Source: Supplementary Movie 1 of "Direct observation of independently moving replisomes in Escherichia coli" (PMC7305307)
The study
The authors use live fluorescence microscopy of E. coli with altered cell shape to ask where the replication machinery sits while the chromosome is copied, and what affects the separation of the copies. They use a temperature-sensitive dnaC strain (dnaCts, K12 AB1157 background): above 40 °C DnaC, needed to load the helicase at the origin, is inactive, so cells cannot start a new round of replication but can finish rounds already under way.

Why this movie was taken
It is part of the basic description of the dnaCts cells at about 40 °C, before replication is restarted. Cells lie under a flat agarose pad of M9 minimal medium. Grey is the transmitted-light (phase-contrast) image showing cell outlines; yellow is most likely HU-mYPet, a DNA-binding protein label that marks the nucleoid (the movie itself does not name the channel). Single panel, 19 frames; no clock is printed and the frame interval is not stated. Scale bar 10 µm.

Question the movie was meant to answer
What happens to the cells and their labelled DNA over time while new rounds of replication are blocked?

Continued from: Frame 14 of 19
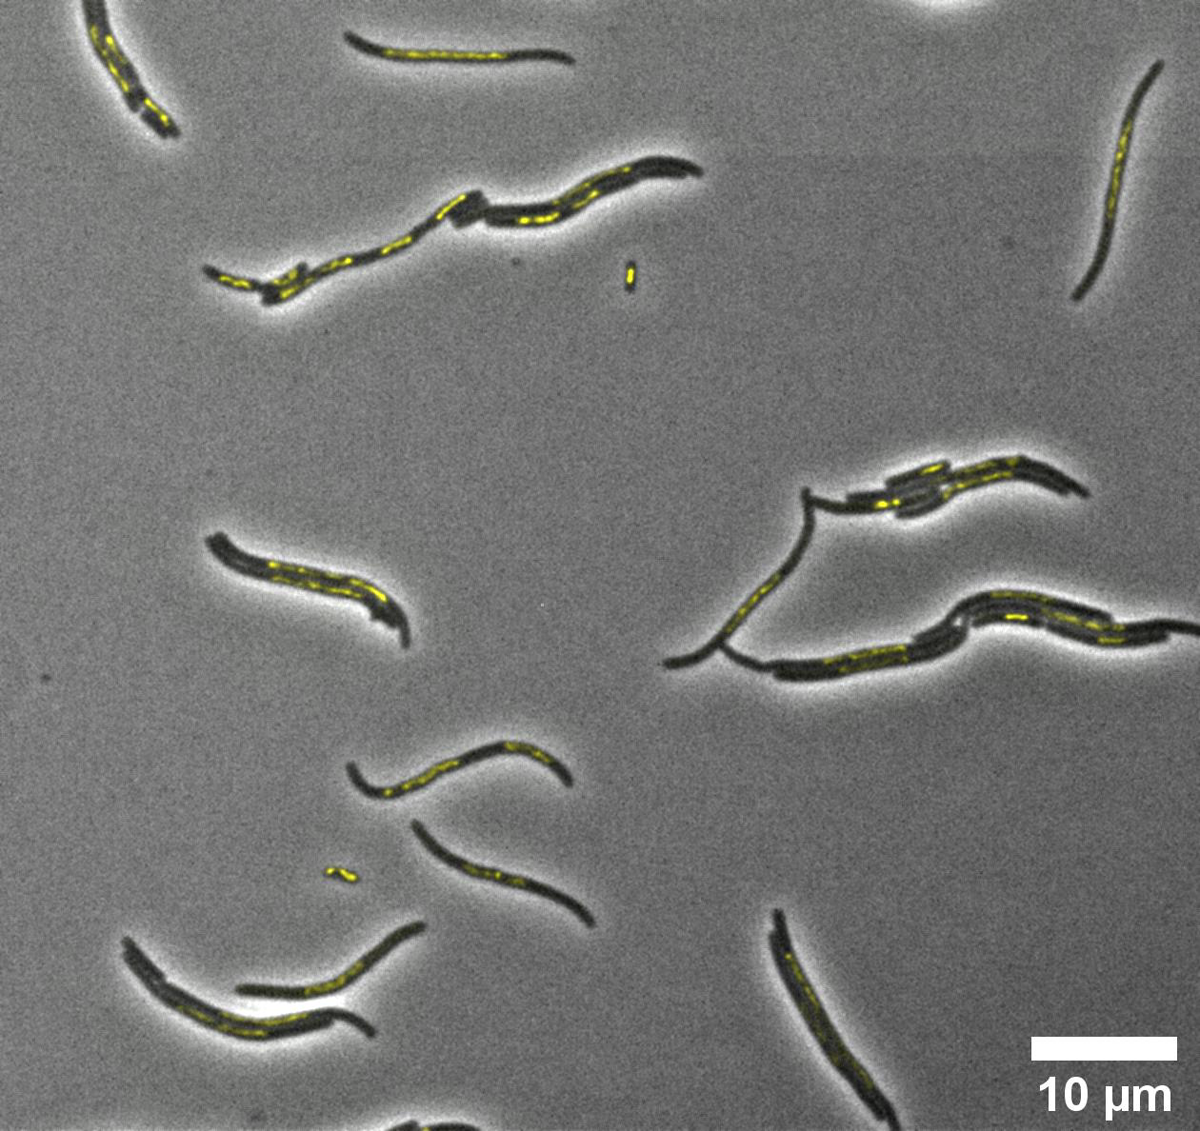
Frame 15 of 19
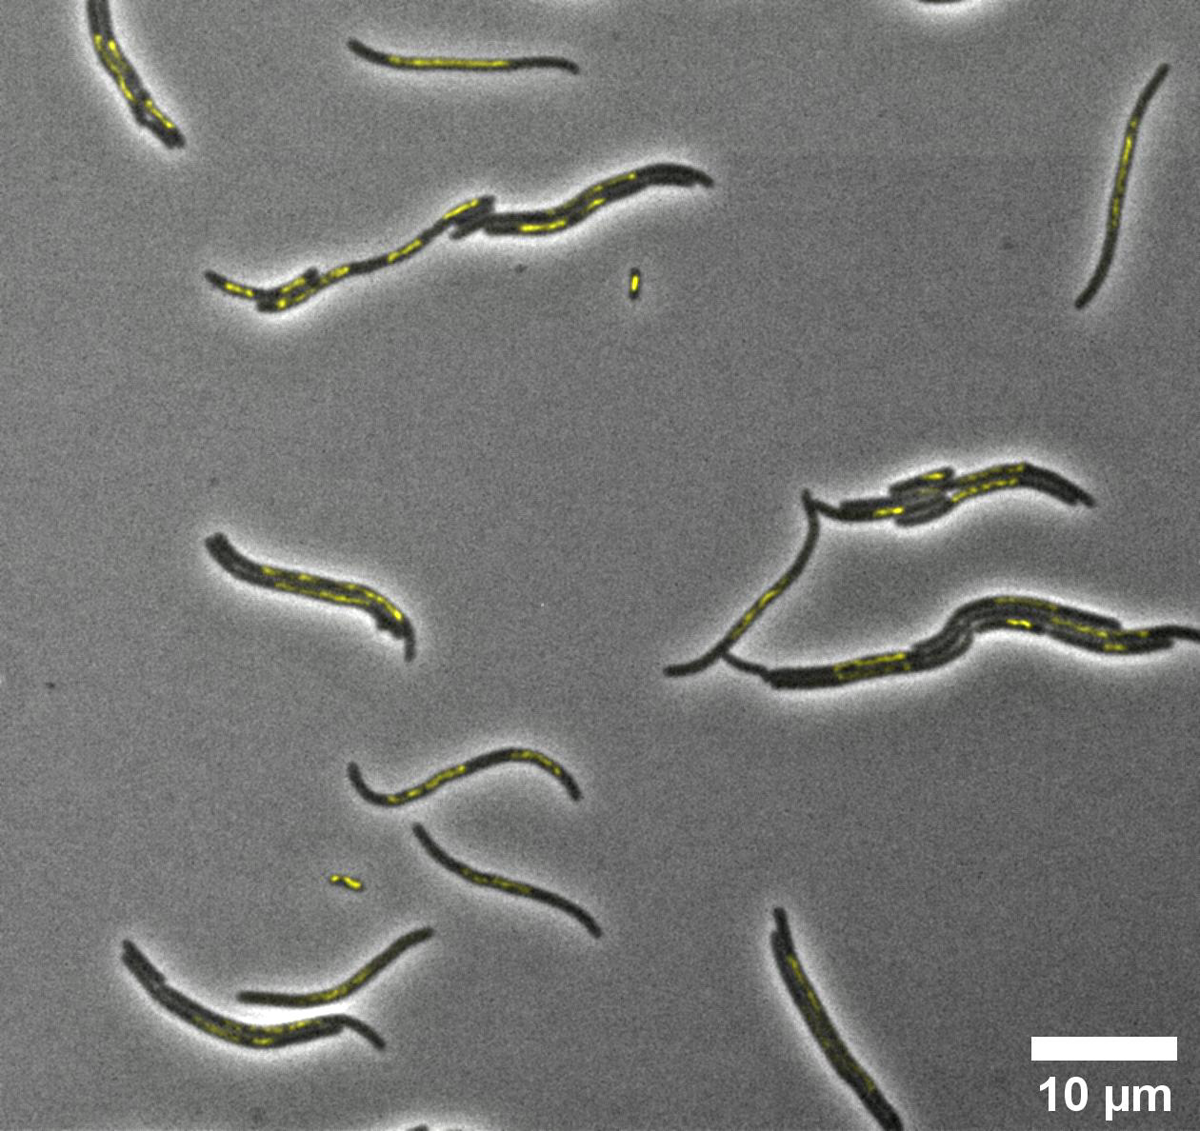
The filaments keep adding envelope at very different rates. The rod with two DNA masses gains nearly 6% in this interval, about 1 µm, whereas single-nucleoid rods gain about 2–4% and one has essentially stopped. More genome copies supporting faster growth would fit this contrast, but one two-mass cell cannot establish it. No clear new division occurs.

Growth is easiest to see where divided cells touch. In the multi-nucleoid filament, the sisters slide further past each other, and their overlap near one end grows to roughly 4 µm, confirming that they are separate cells and that division did not stop elongation. The short HU-mYPet-containing piece in the filament at the field's edge has also shifted alongside its neighbour, which strengthens the reading of a completed cut.

The nucleoids mostly hold their arrangement. The rod with two DNA masses keeps its gap near 3 µm, so the separation persists without measurable widening. In one clustered cell, two bright HU-mYPet beads now form one elongated body, most likely internal rearrangement of a flexible chromosome rather than a change in DNA content.

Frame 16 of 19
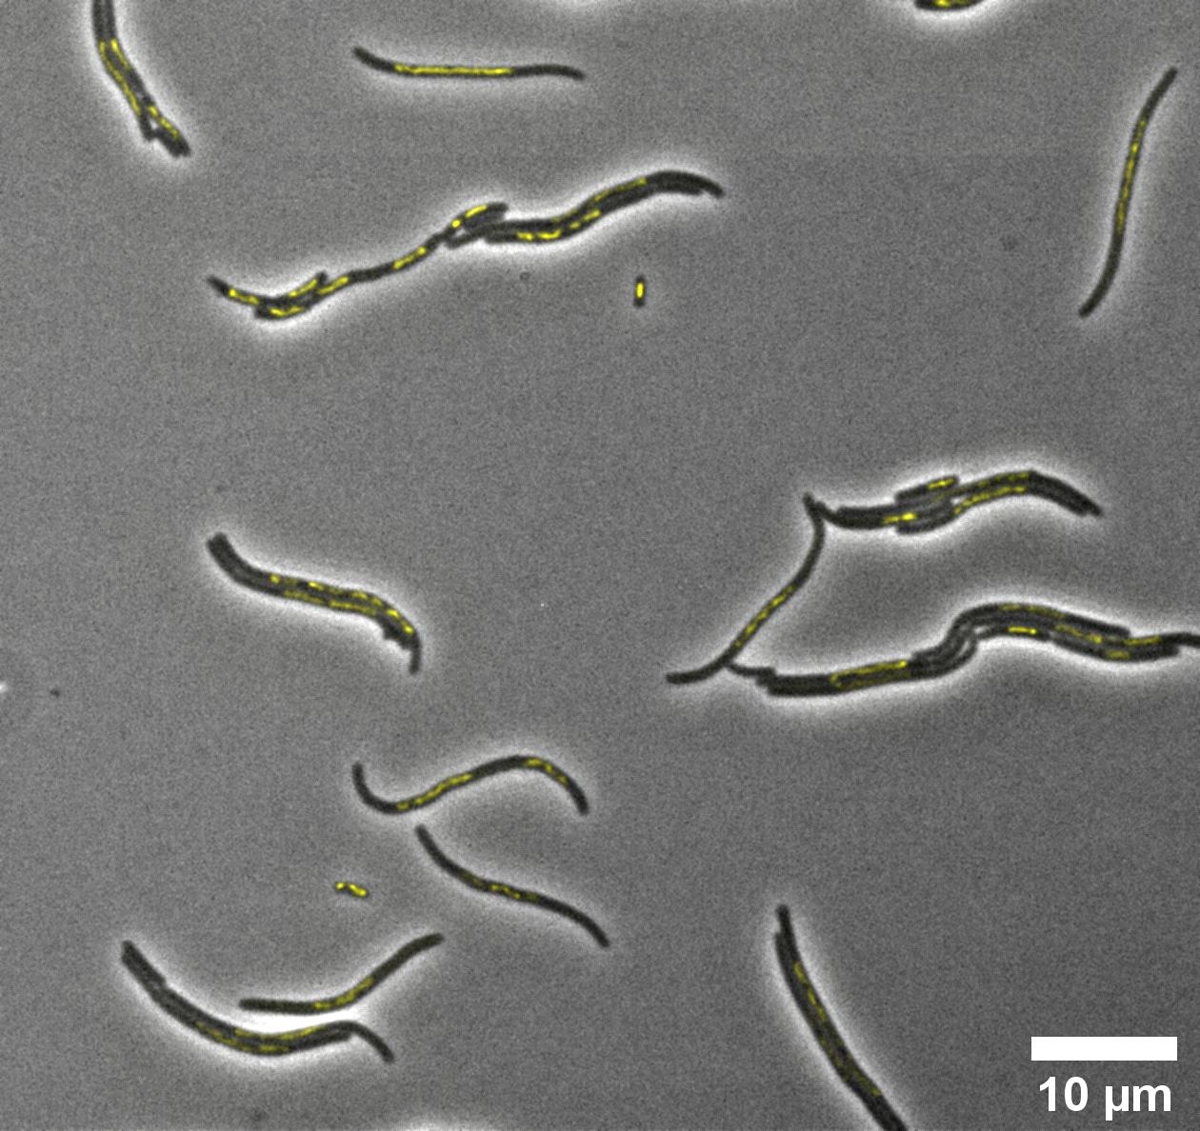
Growth and occasional division continue. The rod with two DNA masses gains about 5%, two single-nucleoid rods gain about 4–5%, one gains about 2%, and one does not lengthen, so the slowdown is uneven and its causes remain unresolved.

In the lower cluster, a thin end about 3 µm long with no visible HU-mYPet now has a blunt edge that slips past its neighbour, where the two previously looked continuous. This probably marks a newly completed cut in DNA-free cytoplasm, again consistent with nucleoid occlusion, although a sister sliding out from beneath could look similar. At the field's edge, the HU-mYPet-containing piece splays away from its neighbour, further supporting the earlier division. In the multi-nucleoid filament, overlap between sisters grows slightly, as envelope synthesis pushes their ends past each other.

The rod with two DNA masses retains a gap of about 3.5 µm without clear widening. In the four-cell bundle by the field's edge, an HU-mYPet mass reaches further into a tail that had looked DNA-free, leaving another part behind. This is probably a nucleoid separating into two, though overlapping cells make it uncertain. Bead changes elsewhere suggest local rearrangement.

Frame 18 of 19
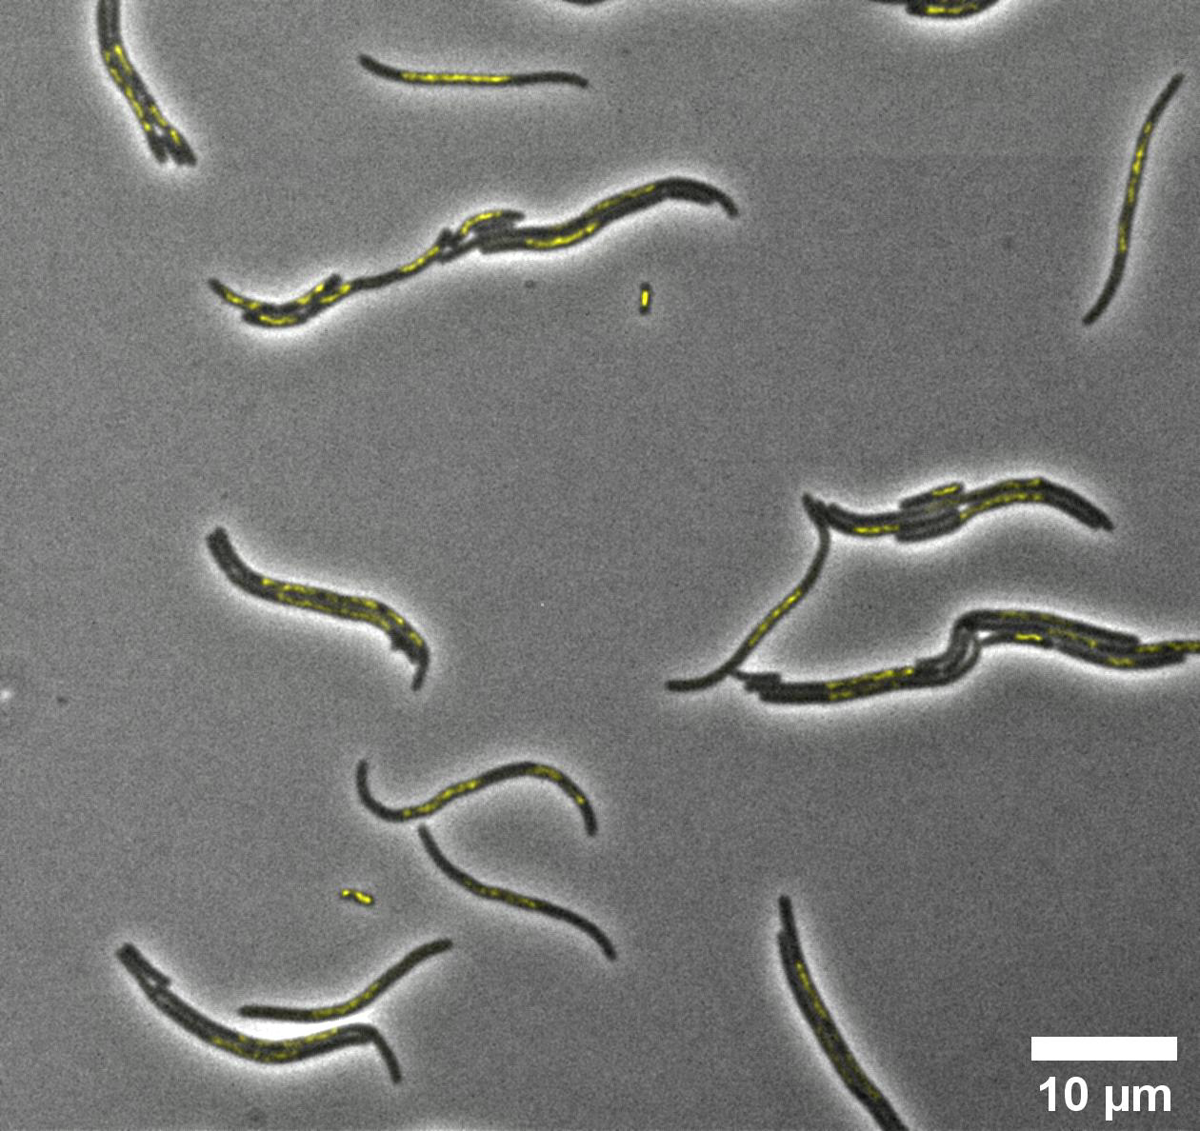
A further division separates DNA masses. In the multi-nucleoid filament, the larger daughter has been cut in the gap before its end mass: a new blunt end now points sideways beside the other cell's end, and HU-mYPet lies on both sides. Its first product therefore carried several segregated nucleoids, not one.

Elsewhere the cells still build envelope, very unequally. Across these two frames, the rod with two DNA masses gains about 9–10%, two single-nucleoid rods gain about 5%, one gains about 1–2%, and one stays unchanged. Growth is also obvious where cells press together: overlap between sisters in the multi-nucleoid filament grows from roughly 4–5 to 6–7 µm. At the field's edge, the HU-mYPet-containing piece advances until its tip nearly draws level with its neighbour's. In the lower cluster, the bundle bends more sharply at its kink, probably because cells that adhere or are confined under agarose buckle as they lengthen.

The rod with two DNA masses keeps its gap near 3.5 µm, so those probable sisters stay apart without dividing. An isolated single nucleoid stays about 8 µm long at mid-cell. The several masses in one filament mean that a uniform, complete block cannot be assumed for every cell.

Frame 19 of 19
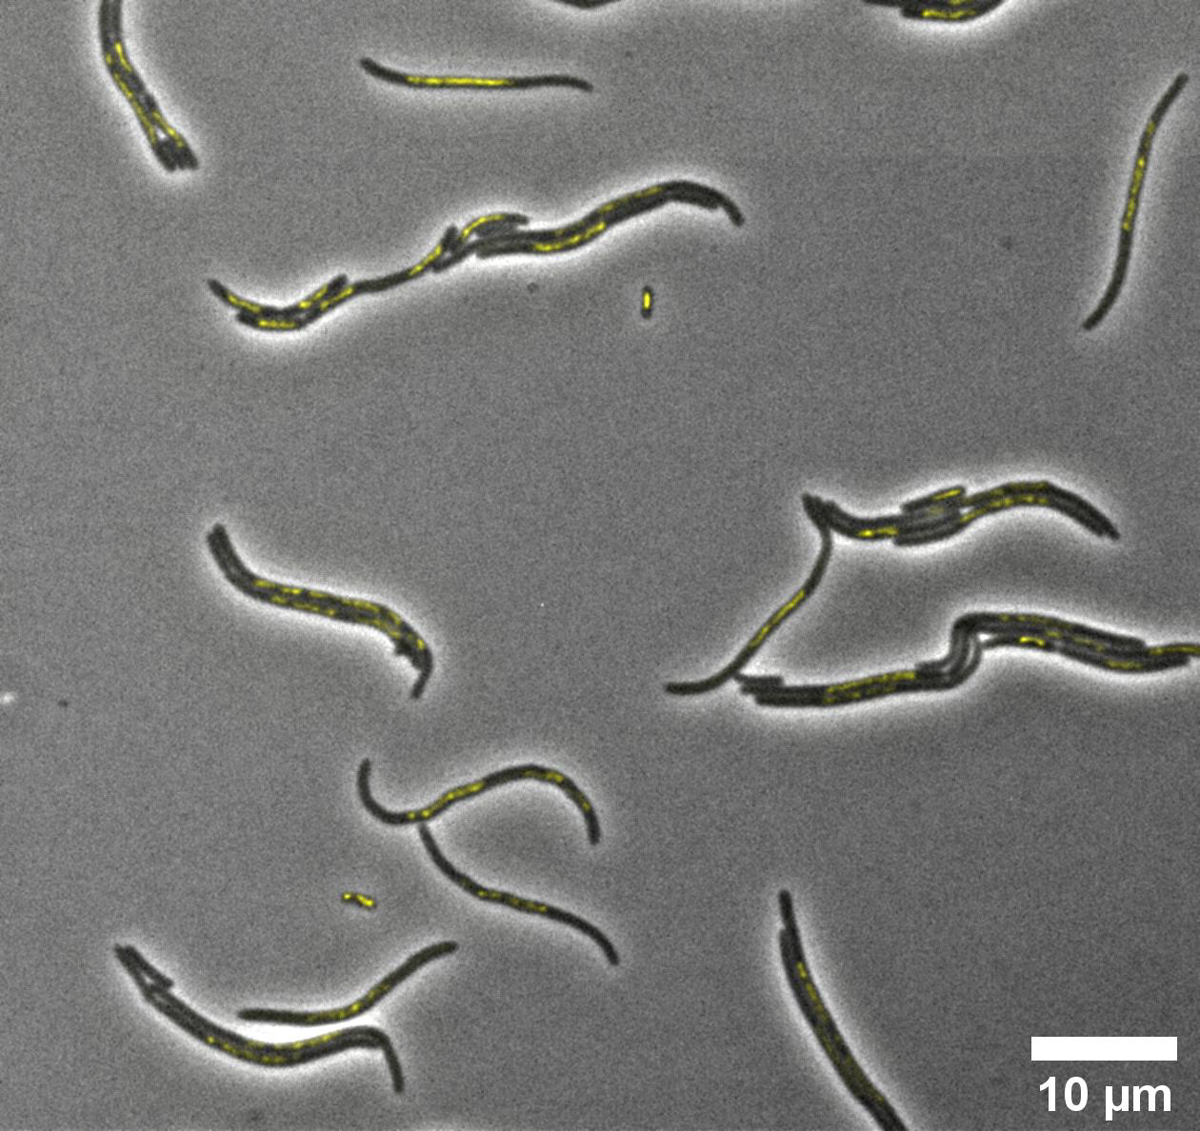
The filaments are still elongating at the end of the movie, with no clear new division. The rod with two DNA masses and one single-nucleoid rod each gain about 3–4%, others about 1–3%, and one remains static; differences of 1–2% are close to the limit of measurement. In the cluster nearest the non-growing bent tiny cell, a DNA-free rod about 4 µm long swings away from its neighbours, opening a fork. Its free end sits at the step seen earlier, supporting a completed cut. The kink in the lower right-hand bundle tightens slightly.

The chromosomes keep their layout. The rod with two HU-mYPet masses stays undivided, now about 22 µm long, and a single nucleoid of nearly 8 µm stays near the middle of a roughly 16 µm cell.

Over the whole movie, many rods lengthened greatly around one central, flexible nucleoid that never filled them. A minority gained separate nucleoid masses: the multi-nucleoid filament went from two lobes to about six masses, in three DNA-containing cells. Its HU-mYPet signal, and that of the two-mass rod, at least doubled, which suggests replication completed or escaped the block during filming, though DNA content was not measured. The cuts seen fell in DNA-poor regions, consistent with nucleoid occlusion.

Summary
Without working DnaC, *E. coli* cannot load DnaB helicase at the origin, so running forks can finish but new rounds should not start. Envelope synthesis does not need DnaC, so cells outgrow their DNA. At frame 1, many rods are already 7–11 µm long with one central HU-mYPet-marked nucleoid. Through frame 8 they elongate by about 4–9% per frame without clear division; some nucleoids barely stretch, others lengthen markedly. By frame 11, a multi-nucleoid filament has divided between DNA masses and cut off a DNA-free end; further cuts follow by frames 14, 16 and 18. That filament goes from two lobes to about six nucleoid masses, and one isolated rod's nucleoid resolves into two. Their HU-mYPet signal at least doubles, so replication probably finished or escaped the block in these cells. Isolated single-nucleoid rods end at roughly 16–19 µm, some still growing, while the two-mass rod reaches 22 µm. The visible cuts avoid DNA, probably through nucleoid occlusion.

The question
While initiation is blocked, most cells become filaments around one nucleoid that stays near mid-cell and leaves long DNA-free ends. Compare the isolated rods in frames 1, 5, 14 and 19. A minority carry several DNA masses that increase in number and move apart, and some of these cells divide (frames 10–18). The movie clearly shows growth outrunning nucleoid multiplication in most cells, but not a uniform arrest. In other work, the dnaC2 block leaks (PMC11666246). The movie only partly answers what happens to the DNA: HU-mYPet marks the nucleoid, not chromosome number or active forks, so run-out and leakage cannot be separated. It also lacks a permissive-temperature control and a stated frame interval.

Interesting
1. Growth may scale with genome copies. Two steadily growing single-nucleoid rods add about 0.4–0.6 µm per frame throughout, whereas the two-mass rod adds about 0.9–1 µm per frame after frame 5. In other work, growth of dnaC2 cells depends on nucleoid number (PMC11666246). One two-mass cell makes this suggestive; another rod stops growing after frame 9 although its HU-mYPet signal doubles, so DNA is not the only limit. Test: measure growth rate against origin and terminus counts.

2. A nucleoid can resist stretching. In one rod it lengthens only from about 3 to 5.5 µm while the cell goes from 7 to 17 µm, with no rise in HU-mYPet signal. In the rod that stopped growing it reaches about 8 µm, but there the signal doubles, so extra DNA or HU could contribute. Limited relaxation of one chromosome is plausible for the first, with moderate confidence. Test: label loci, quantify DNA, and vary cell length independently with cephalexin.

3. Compact nucleoids have different fates. Two tiny cells keep bright, dense DNA and never grow, whereas two clustered cells with similar nucleoids loosen as they grow. Growth and transcription may open the nucleoid; confidence is low. Test: add viability dyes, or rifampicin to growing cells.

